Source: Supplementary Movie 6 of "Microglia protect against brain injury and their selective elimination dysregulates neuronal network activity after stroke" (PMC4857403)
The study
The authors remove microglia from the mouse brain by feeding a diet with the CSF1R inhibitor PLX3397 for 3 weeks, then use in vivo two-photon calcium imaging to ask how microglia affect neuronal activity in injured and uninjured brain.

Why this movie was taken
It is the microglia-depleted case of a test in the non-ischaemic brain; a separate movie shows a control mouse. 100 mM KCl, widely used to trigger neuronal depolarization and spreading depolarization, was applied to the cortical surface of a mouse under light isoflurane anaesthesia. Neurons express the calcium sensor GCaMP6s (green, brighter when calcium rises), delivered by AAV with a synapsin promoter two weeks earlier. Microglia are not labelled in this movie. Single panel, cerebral cortex, resonant scanning at 31.25 frames per second. The printed clock runs 00:00 to 01:59, read as min:s, matching the 2-min recording sessions. No scale bar; the exact time since KCl application is not given.

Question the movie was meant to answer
How does the calcium signal of cortical neurons and the surrounding neuropil behave across the field after KCl when microglia are absent?

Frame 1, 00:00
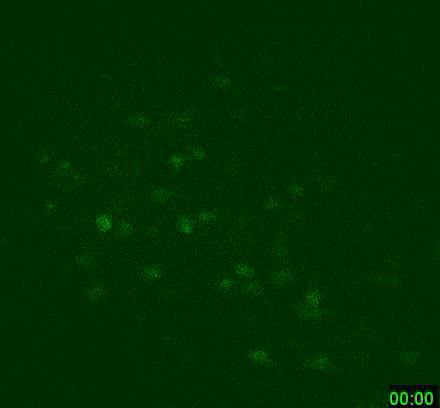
Cortical neurons here sit at low resting calcium, most of them apparently quiet: some two to three dozen cell bodies show faint GCaMP6s signal, and the neuropil between them, the mesh of dendrites, axons and synapses, is nearly dark. A few somata are brighter, one especially, which could mean recent firing or simply more indicator; a single frame cannot separate these. The dark gaps are not empty tissue, since unlabelled glia, vessels and weakly expressing neurons probably fill them.

Normally, neurons keep potassium high inside and calcium very low, using ion pumps, while astrocytes clear the potassium released by firing. Spikes open voltage-gated calcium channels, and GCaMP6s reports the entry as a rise lasting up to seconds. KCl on the cortical surface weakens the potassium gradient and depolarizes neurons. In other work, when local potassium and glutamate outrun clearance, neighbouring cells depolarize in turn and a wave of spreading depolarization crosses the cortex at millimetres per minute, followed by silence.

Microglia, which may help restrain such excitability, have been depleted by PLX3397. The test is whether neurons and neuropil now flare locally, together or as a travelling front. No such event is visible yet, although the KCl may already be acting.

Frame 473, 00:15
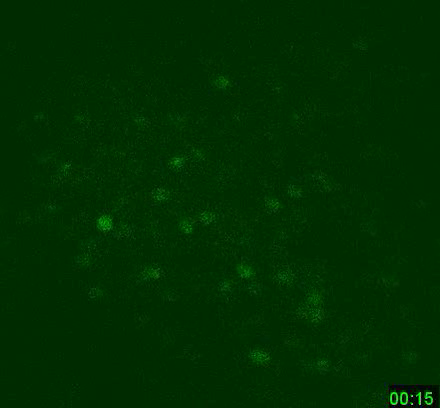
The cortex stays in its low-calcium state without spreading depolarization, but its neurons are partly active together, not only one by one. Around 00:04 to 00:05 the neuropil brightens slightly across most of the tissue that expresses the indicator, and at the same moment the dim neuron beside the brightest soma, another nearer the top of the group and several more brighten strongly, then fade over the next 5 to 10 s. A weaker shared rise follows at about 00:14. The tissue does not shift during these episodes, so a focus change is an unlikely cause.

A volley of shared synaptic input probably depolarizes many dendrites at once and makes a subset of cells spike. In other work, neuropil calcium follows the slow oscillation of the field potential (PMC9950142). Isoflurane alone can produce such synchrony, although mainly at higher doses (PMC4830828), so it cannot be credited to missing microglia.

The brightest soma rises with the first episode yet stays bright throughout, which favours abundant indicator or sustained calcium. Each rise ends by itself, so potassium clearance, probably largely astrocytic, still keeps depolarization below the runaway point.

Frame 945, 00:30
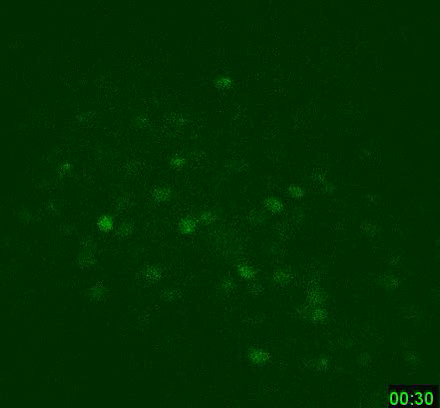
The cortex is still at low calcium with no spreading depolarization, and its activity continues as brief episodes shared by many cells. Neuropil across the expressing tissue rises slightly at about 00:17, 00:22 and 00:29 and falls back each time within a few seconds. Different neurons stand out on each occasion: the brightest soma and one above it at 00:17, the middle neuron and the cell touching it at 00:22, and the middle neuron most strongly at 00:29, when its neighbour barely follows.

This pattern fits recurring network volleys that reach most dendrites but drive only some cells to a spike burst, opening voltage-gated calcium channels. Potassium building up around the touching pair at 00:29 should have depolarized both. The tissue stays in place, so focus does not explain the episodes.

The brightest soma's rise at 00:17 slips back over roughly 10 s, so it is a responsive neuron with transients on top of a high baseline. Half a minute in, neurons without microglia do fire partly together, but light isoflurane may be responsible, and nothing here spreads slowly from cell to cell.

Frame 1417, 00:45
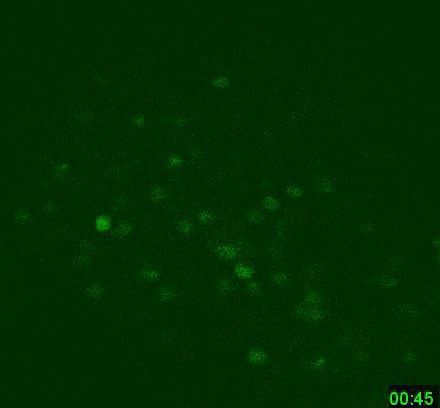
The cortex keeps producing shared episodes rather than spreading depolarization. Neuropil over nearly the whole expressing tissue brightens slightly at about 00:34 to 00:37 and again near 00:42, and several neurons join each time. The brightest soma rises strongly at 00:35, by about a quarter, then declines over the next 10 s. Volleys of common synaptic input probably cause both, as before.

The middle neuron that fired at 00:29 dims over several seconds, as pumps and exchangers clear its calcium and GCaMP6s slowly releases what it bound. Meanwhile a neuron barely detectable at 00:30 emerges beside the bright cell in the lower middle of the group: it rises from about 00:31, is distinct by 00:37 and is still raised at 00:45. The tissue had not yet moved when it appeared, so this is probably real activity, with repeated firing or slow clearance holding calcium up. The neuropil around it rises too.

From about 00:42 all somata begin to shift very slightly to one side, too little to explain these events. No episode grows or travels as a slow front, so released potassium remains below the level needed for a propagating wave.

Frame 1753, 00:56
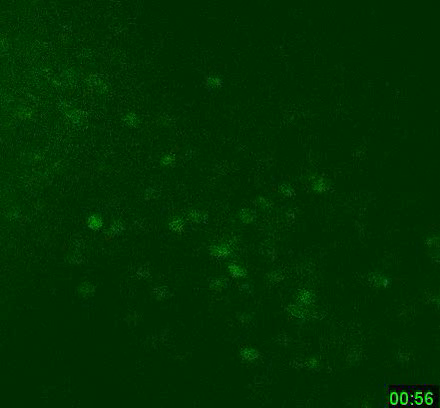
Calcium is now rising across a whole patch of cortex, probably the leading edge of a spreading depolarization entering from one side. Until 00:54 the earlier pattern continues: shared episodes at about 00:49 and 00:52 lift the neuropil slightly, and at 00:52 the brightest soma, the middle neuron and one above and to the right of the brightest all brighten before fading. Then, from about 00:55, the neuropil in the upper left corner lights up diffusely and several barely visible somata emerge within it, while the neuropil beyond stays dark.

Dendrites, axons and cell bodies rising together on one side suggest that potassium and glutamate there have outrun clearance, depolarizing membranes en masse and opening voltage-gated calcium channels and NMDA receptors. The shared episodes appeared nearly everywhere at once and ended within seconds, so this is a different event.

The whole field of somata has also slid sideways by most of a soma width since about 00:42, so the movement began before any glow. A depth change may therefore explain the dimmer brightest soma, but not a one-sided neuropil glow. Whether it propagates is not yet shown, nor is a role for missing microglia.

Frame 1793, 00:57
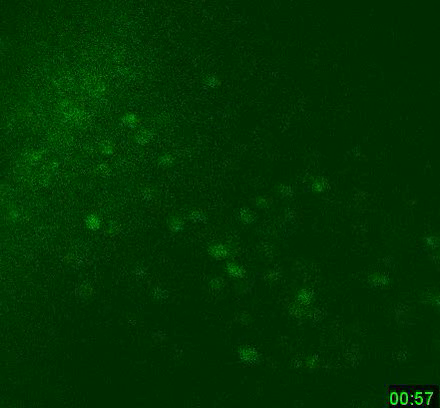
The calcium rise is now propagating, which strengthens the case for spreading depolarization. In about 1.3 s the neuropil glow deepens and its edge moves inward from the upper left by roughly five soma widths. Neurons in its path join in sequence: one emerges below and to the left of the already visible upper-left soma, then two more appear on either side of it, while that soma itself brightens. Neurons farther ahead, including the central group, stay near their earlier levels.

Assuming ordinary soma sizes, this pace is about 50 micrometres per second, or near 3 mm per minute. That lies close to the 4 mm per minute reported for spreading depolarization (PMC8047013, PMC7393358) and is far slower than axonal conduction. Probably potassium and glutamate released by depolarized cells diffuse to the next ones, which depolarize, admit calcium and release more.

All somata now sit nearly a full soma width from where they began, but that displacement is shared across the field and cannot produce an ordered front. The neuron just ahead of the front does not brighten, and even dims slightly, so the edge has not reached it. Microglial loss cannot be credited without the control.

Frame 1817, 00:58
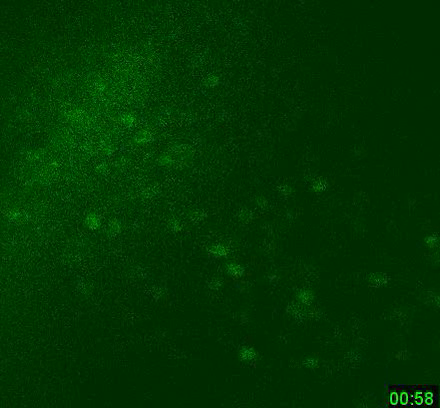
The spreading depolarization is still advancing, carried by neuropil and cell bodies together. Over about 0.8 s the densest glow shifts toward the centre and upper edge, and its boundary moves roughly three soma widths, matching the earlier pace. A diffuse patch develops beside the soma at the front's right margin. Such a patch fits dendrites and axons filling with calcium, probably through voltage-gated channels and NMDA receptors, although an out-of-focus cell body could contribute.

Recruitment of somata is uneven. The faint neuron touching the bright left-hand soma becomes distinct, and another nearer the centre brightens modestly, while a soma inside the glow loses contrast as the neuropil around it rises. Local differences in synaptic input, potassium clearance or indicator level could explain this.

The central and right-hand neurons show no rise, and a few dim slightly. Some are still fading from their burst at 00:52, and the sideways shift of the tissue may have moved others out of focus. Tissue ahead of the front apparently still holds its ionic gradients.

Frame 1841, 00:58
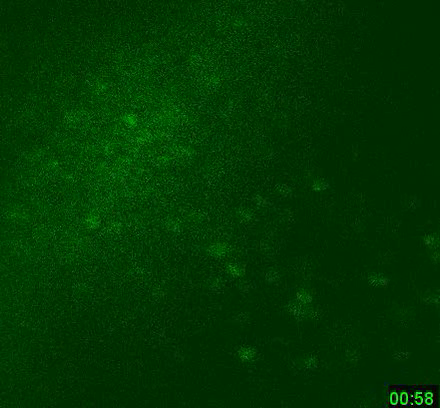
The spreading depolarization has moved deeper into the field in under a second. Its densest glow shifts inward by about three soma widths, and the mesh along the lower left flank brightens too, so the front is a broad diagonal band. Dendrites and axons here are probably admitting calcium together as potassium and glutamate spread.

Most cell bodies in the upper-left tissue take part, brightening at least as much as the neuropil around them. The soma that stays distinct within the band roughly doubles its pre-wave brightness, so this is strong somatic calcium entry. Others seem to vanish only because the mesh rises to meet them. The bright left-hand soma, the brightest cell since the start, genuinely dims. GCaMP6s releases calcium too slowly for recovery to explain that, and this cell began fading as the tissue slid sideways, so displacement out of focus is likelier.

The first tissue to light, in the upper left corner, is already past its peak but still holds well over half of its rise. The central and right-hand neurons show no coordinated rise, so the front has apparently not recruited them.

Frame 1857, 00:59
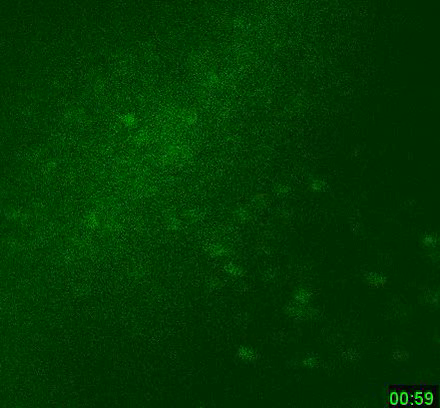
The calcium wave is now a travelling band: neuropil ahead of it fills while neuropil behind it falls partway back. In about half a second the densest glow moves inward by about two soma widths and spreads along the upper and lower left flanks, while the upper left corner, among the first tissue to light, pales further. Within the band, one soma becomes distinct to the right of the persistently bright upper-left neuron, so cell bodies admit calcium along with the dendrites and axons around them.

The paling is real but incomplete. About 3 s after its peak the corner still keeps roughly half of its rise, so a sharp crest is settling onto a raised level rather than ending. Probably the first massive calcium entry slows while the membranes are still depolarized or clearance is only starting. In other work on cortical spreading depolarization the calcium signal stayed up for about half a minute (PMC11782206), which fits such a tail, though calcium alone cannot prove full depolarization.

Central neurons only flicker and right-hand cells show no shared rise, so neither group has clearly been recruited.

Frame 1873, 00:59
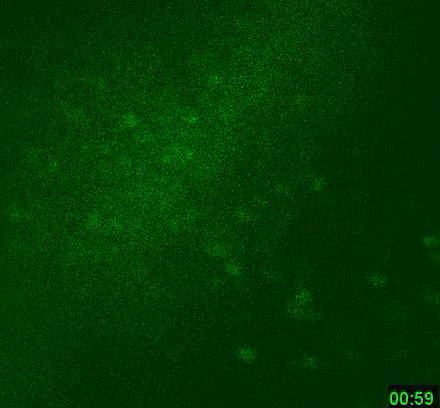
The calcium wave keeps moving toward the central neurons, and individual cell bodies just behind its edge are still filling with calcium. In about half a second the leading glow advances by about two soma widths, faintly reaching tissue at the upper right, while the neuropil far behind it pales.

Near the densest glow, the soma to the right of the persistently bright upper-left neuron sharpens, and a diffuse patch below it resolves into two compact spots. The right-hand spot is a neuron that had been quiet since its transient at 00:05; it now climbs steeply, above the neuropil around it. So these cells are being recruited, probably by the same potassium and glutamate that depolarize the mesh, through calcium channels in the cell body itself.

The uppermost central neurons fade slightly before the neuropil around them clearly brightens. At least the middle neuron is still clearing calcium from its burst at 00:52, so its dimming needs no special signal ahead of the front. The sideways tissue shift may add to it, but that shift began well before the wave and does not travel with it. Lower right neurons remain unrecruited.

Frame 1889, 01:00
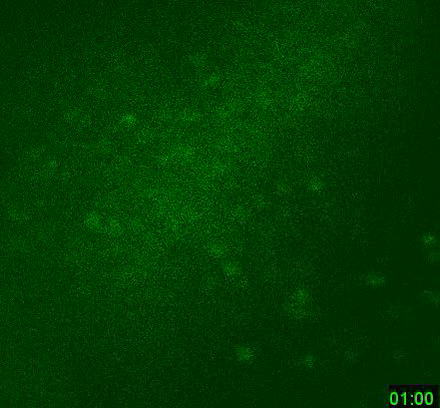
The calcium wave continues toward the central neurons at about its earlier pace. In roughly half a second its leading glow advances about two soma widths and fills more tissue toward the upper right, while neuropil in the wake keeps thinning. Dendrites and axons at the front are probably still being depolarized by potassium and glutamate from tissue just behind.

On the left flank, two neighbouring somata stand out as the mesh around them pales. They differ: the left one is the cell that has been brightest since the start, and it is still slowly dimming, so its visibility says nothing about calcium left by the wave. The right-hand neighbour did brighten as the front arrived and is only now passing its peak. Near the persistently bright upper-left neuron, the two compact spots below it hold high calcium even as they look softer against the bright mesh.

The uppermost-left central neuron loses contrast as the glow reaches it, because the mesh rises more than the cell does. Central neurons farther ahead and those at the lower right still show no shared increase, so these cells probably retain most of their ionic gradients.

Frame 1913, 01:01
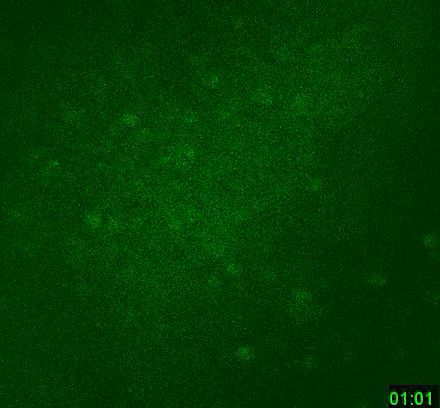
The calcium wave has entered the central group, and its band is becoming broader as it goes. In about 0.8 s the neuropil glow advances another three soma widths toward the right and lower right. Each patch of neuropil now takes longer to fill, somewhat over 2 s against about 1.6 s where the wave entered, and the tissue behind keeps about half of its rise, so the bright zone widens and its edges soften. The central neuropil itself rises as much as the tissue before it. A smeared rise could mean that dendrites and axons are recruited less synchronously here.

The first central neurons brighten, but mostly in step with the mesh, so they merge into the glow instead of standing out. Light from out-of-focus neuropil contributes to that rise, and displacement of the tissue may hide part of the somatic response. A few lower right neurons still in dark neuropil also soften, which fits displacement rather than sudden silencing.

In the wake, two somata near the upper right become more compact as the mesh around them pales, suggesting that some somata clear calcium more slowly than thin processes, without proving it.

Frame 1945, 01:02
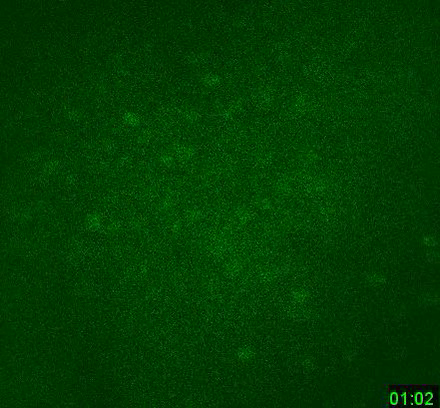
The calcium wave continues through the central group toward the right and lower right, so depolarization is probably still passing from neighbour to neighbour. Over about 1 s its leading glow advances roughly four soma widths, while neuropil at the upper right passes its peak and pales. Partial recovery now follows the front there as well as on the left, as expected if dendrites and axons are starting to clear calcium.

The right-hand central neurons do brighten, briefly and at the same moment as the mesh around them, so they seem to blend in rather than surge. Spreading depolarization probably reaches these cell bodies too, although neuropil light above and below them makes the somatic share uncertain.

In the wake, the two neighbouring somata below and to the right of the persistently bright upper-left neuron remain distinct as the mesh thins. The right-hand one is informative, because it was quiet just before the wave: its continued excess over its surroundings supports slower calcium clearance in a cell body than in thin processes. The farthest lower-right neurons show no increase, so the front has apparently not yet recruited them.

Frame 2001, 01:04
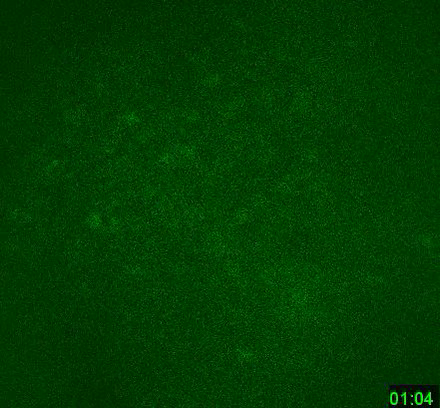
The calcium wave has reached the lower right neurons at about its earlier pace. Over nearly 2 s the front travels roughly eight soma widths, from the central group past the neuron at its lower right. The mesh around that neuron fills and the previously dark tissue beyond begins to brighten, so dendrites and axons there are probably now depolarizing and admitting calcium. The rise is slower and smaller than in the upper left, which could reflect less indicator or a weaker influx.

The neuron itself was already bright and adds little, so it blends into the glow. Cells farther right and below rise by slightly less than the mesh around them, the reverse of the upper-left somata, and a few dim before dense glow arrives. Displacement out of focus probably hides part of their response.

Behind the front, central neuropil pales but remains well above its pre-wave level. On the left flank both neighbouring somata are visible. The left one was bright from the start, so it is not evidence for slow clearance; its neighbour's small excess could be.

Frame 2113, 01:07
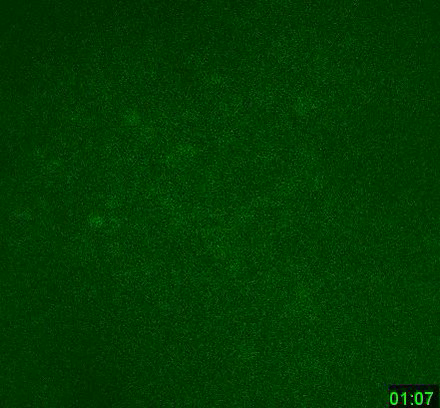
The crest of the calcium wave is now leaving through the lower right, but the cortex behind it is far from recovered. Over about 3.5 s the dense neuropil glow around the lower right neuron flattens and the darker tissue beyond it brightens to its own peak, the last corner reaching it at about 01:06 to 01:07. The whole field then glows nearly evenly. Averaged over the field the neuropil still holds roughly 60% of its peak rise, about 80% at the lower right and under 40% at the upper left.

This evenness is a sustained rise everywhere, not a return to rest. Dendrites and axons have passed their fastest calcium entry but probably remain partly depolarized, or clear calcium only slowly. The gradient follows the order in which tissue was reached.

The neuron at the right edge and the one near the lower edge lose contrast in this haze without a clear surge of their own. On the left flank the brightest soma of the recording stays visible, while its neighbour weakens. Central neurons have not regained their pre-wave contrast, because the mesh around them is still bright and the tissue is still displaced. Silencing is possible, but this frame cannot show it.

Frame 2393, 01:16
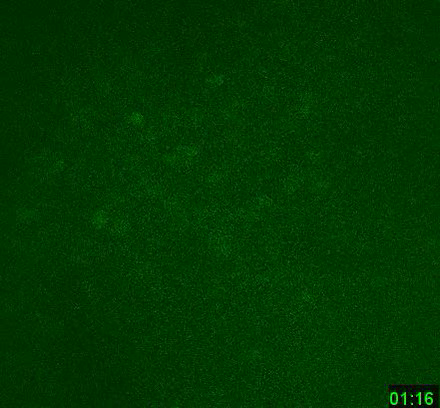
The cortex is recovering slowly from a calcium rise that is still large. After about 9 s the neuropil keeps nearly half of its peak rise, about a quarter at the upper left and two thirds at the lower right, and no second wave enters. This tail is far slower than the passage of the front. Pumps and exchangers are probably working against continued entry or a large calcium load, beginning where the wave arrived first.

As the mesh darkens, the persistently bright upper-left neuron becomes more compact, and a few faint cell bodies right of the middle are just detectable. Their own brightness hardly changes while their surroundings fall, so this is not renewed firing. The tissue is also sliding back toward its starting place, which may restore focus.

The shared episodes that lifted neurons and neuropil every few seconds before the wave are now absent. The neuropil is bright enough that a similar ripple should show, so their loss is real. That fits the silence known to follow spreading depolarization, attributed in part to raised extracellular potassium that inactivates sodium channels (PMC8047013).

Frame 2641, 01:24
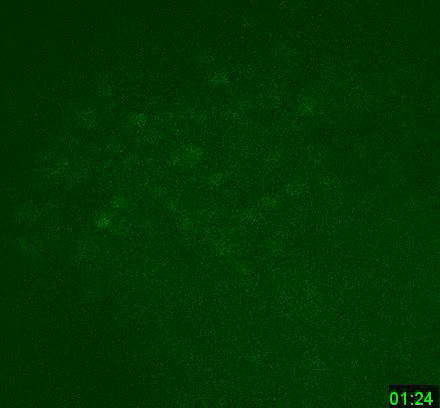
The cortex continues its slow recovery, with neuropil calcium still clearly raised and no second wave. After another 8 s it keeps about 30% of its peak rise, only about a tenth at the upper left but half at the lower right. Recovery is therefore sweeping across the field in the order the wave took, as expected if each patch of dendrites and axons clears calcium on its own clock.

Faint cell bodies become easier to pick out across the upper and central tissue. Most of these somata do not brighten; the mesh around them darkens while they stay at nearly the same level. So they are probably holding calcium longer than thin processes, or simply contain more indicator, and they are not firing anew. On the left flank, a small soma just above the brightest one emerges from about 01:20 in the same way.

No soma rises and falls, and the shared ripple in the neuropil has not returned. About half a minute after the front entered, network activity therefore remains suppressed as far as calcium can show. The tissue has moved most of the way back toward its starting position, which may also sharpen some cells.

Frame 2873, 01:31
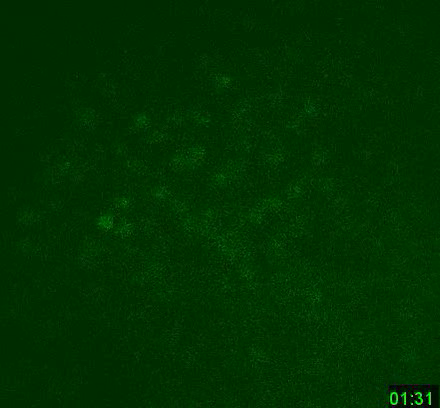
Neuropil calcium has returned to about its pre-wave level in the upper left, where the wave entered, while the lower right still holds more than a third of its rise. The neurons are becoming visible again as separate cells over about 7 s, and a faint one reappears low in the field from about 01:29. Dendrites and axons are probably clearing the last of their calcium, later where the wave came later.

Somata sharpen across the upper and central tissue mostly because the mesh around them darkens while their own brightness stays level. The brightest soma on the left flank does gain a little, and all three cells of that cluster stand out at 01:31. The tissue has by now slid back almost to its original position, so regained focus explains that gain better than new calcium entry.

No neuron shows a clear rise and fall, and the episodes that neurons and neuropil shared before the wave are still missing. Transients of the earlier size would be visible now, so suppressed firing is the likeliest reading, although weak events and membrane potential remain beyond this indicator.

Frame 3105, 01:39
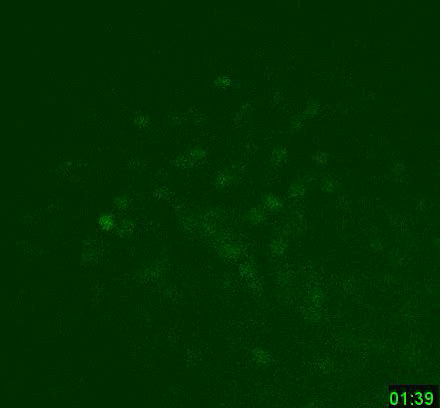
The cortex is completing its slow recovery, and the last part of the field the wave crossed is now catching up. Over about 8 s the neuropil haze thins further, particularly toward the lower right, where about 14% of the rise remains and neurons re-emerge as compact somata from about 01:35. Most other neuropil is back at its pre-wave level. Recovery at the lower right lags the upper tissue by longer than the front took to cross, so clearance there is also slower, perhaps because calcium load or pump capacity differs.

Central and right-hand somata also sharpen, while a few faint ones at the far left fade. The tissue is now back in place sideways, but the set of cells in view is not quite the same as before, so a small depth change probably remains.

The brightest soma on the left flank has grown slightly brighter as the tissue settled. It was the brightest cell before the wave too, so abundant indicator or sustained calcium explains it.

No neuron shows a distinct transient, although many are now resolvable, and no shared episode has occurred since the wave. Continued suppression is well supported in calcium, which still cannot establish electrical silence.

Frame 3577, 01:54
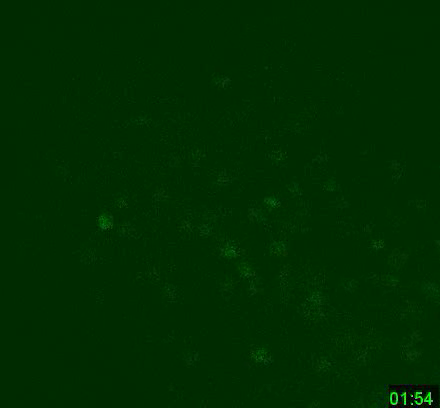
The cortex finishes losing wave calcium and settles below where it began, nearly a minute after the front entered, with no second wave. Over 15 s the neuropil darkens further, most clearly around the central neurons and toward the lower right, so pumps and exchangers have probably nearly finished clearing dendrites and axons there. The mesh is now slightly dimmer than before the wave. Loss of the spontaneous volleys that used to lift it would do this, and a similar drop below baseline follows spreading depolarization in other work (PMC11782206), though a lasting depth change or bleaching could contribute.

Somata in the upper and upper-central tissue, which the wave crossed first, now fade gradually, while several at the lower edge and right stay distinct or sharpen. Cell bodies may be clearing calcium in the order they were reached, later than their neuropil. A slow tilt or focus drift could produce the same gradient.

The brightest soma on the left flank still stands out, as it did from the start. No neuron shows a clear transient and no shared episode returns, so suppression remains the likeliest reading, though dimmer somata make small events harder to exclude.

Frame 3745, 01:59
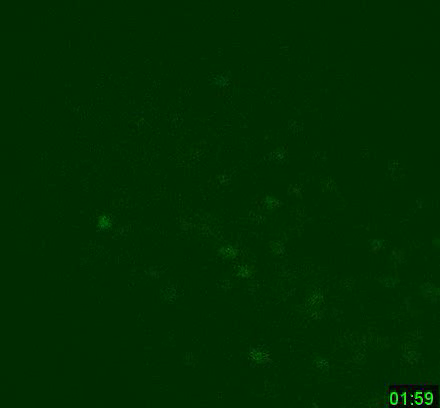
The cortex ends the recording at low calcium, with one wave behind it and no second one forming. Over the last 5 s the neuropil stays dark, slightly below its level before the wave, and the somata only flicker around their levels at 01:54. The central pair, the lower-edge neuron and the brightest left-flank soma remain visible, and no cell shows a distinct transient. Calcium clearance from dendrites and axons is therefore probably complete.

About a minute after the front entered, neither the single-cell transients nor the shared episodes seen every few seconds before it have returned. The episodes were already missing while the neuropil was still bright, so faint signal alone does not explain their absence. Other work reports depressed activity for up to an hour after KCl-induced waves (PMC8047013). A small change in depth could still hide weak events in individual cells.

Across the session, microglia-depleted cortex carried one slow calcium wave after KCl, with neuropil and cell bodies rising together and then losing their shared activity. Spreading depolarization is the likeliest cause, but without voltage or potassium recordings it remains an inference, and one mouse cannot show what missing microglia contribute.

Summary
Resting neurons hold low calcium and steep ion gradients; synaptic input and spikes admit calcium, which GCaMP6s reports until pumps and exchangers remove it. From 00:00 to about 00:54 microglia-depleted cortex produced small episodes every few seconds in which neuropil over most of the expressing tissue rose together and a changing subset of neurons fired. From about 00:55 dendrites, axons and somata at the upper left brightened strongly. The wave reached the middle by 01:00 and the lower right by 01:04, recruiting tissue in order, probably as potassium and glutamate outran clearance. Its steady pace of about 4.5 soma widths per second is near 3 mm/min, assuming ordinary soma sizes. Behind the front calcium fell partway within seconds, then stayed raised: nearly half of the peak rise remained at 01:16 and about 15% at 01:31, with the lower right last. By 01:59 neuropil was slightly below its pre-wave level, and neither shared episodes nor single-cell transients had returned. I infer spreading depolarization; voltage and potassium were not measured.

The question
The movie answers the descriptive question clearly. After KCl, calcium rises as one slow wave crossing the field from upper left to lower right in about 9 s, and it decays in two phases over 30 to 50 s. Nearly all visible somata brighten as it passes: upper-left cells by more than the neuropil around them, central cells about equally, lower-right cells slightly less, so the latter merge into the glow. Out-of-focus neuropil light and tissue displacement make those somatic amplitudes uncertain. The wave shows that microglial depletion did not prevent a KCl-evoked wave in this mouse. The paper's control movie also shows a single travelling wave, but there calcium stayed above half of its peak for about 44 s, against a median of about 15 s here. Depth, indicator level and display differ and parts of the control are saturated, so one mouse each cannot show that missing microglia shorten it. That needs replicate mice, matched depth and known KCl timing.

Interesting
1. Before the wave, neurons and neuropil rose together at about 00:05, 00:14, 00:17, 00:22, 00:29, 00:34, 00:42, 00:49 and 00:52, without tissue movement through at least 00:35, and this stopped after the wave. I am confident of both. The cause is open: isoflurane can synchronize cortex, mainly at higher doses (PMC4830828), and the study's depleted ischaemic movie is captioned as showing slow neuronal oscillations. Field potential recording in control and depleted mice at matched anaesthesia would separate these.

2. All somata slide sideways from about 00:42, more than 10 s before the wave is visible, reach nearly one soma width by 00:57 and return by about 01:30. The shift is certain, its cause is not: a vascular or swelling response to a wave still outside the field, the KCl solution, or animal movement. Vessel dye, a calcium-independent label and volume imaging would test this.

3. The decay lengthens along the wave's path: the width at half height grows from about 5 s at the upper left to about 25 s at the lower right. Weaker first peaks, a larger calcium load or slower clearance could each do this. Potassium recording and a ratiometric indicator along the path would help.

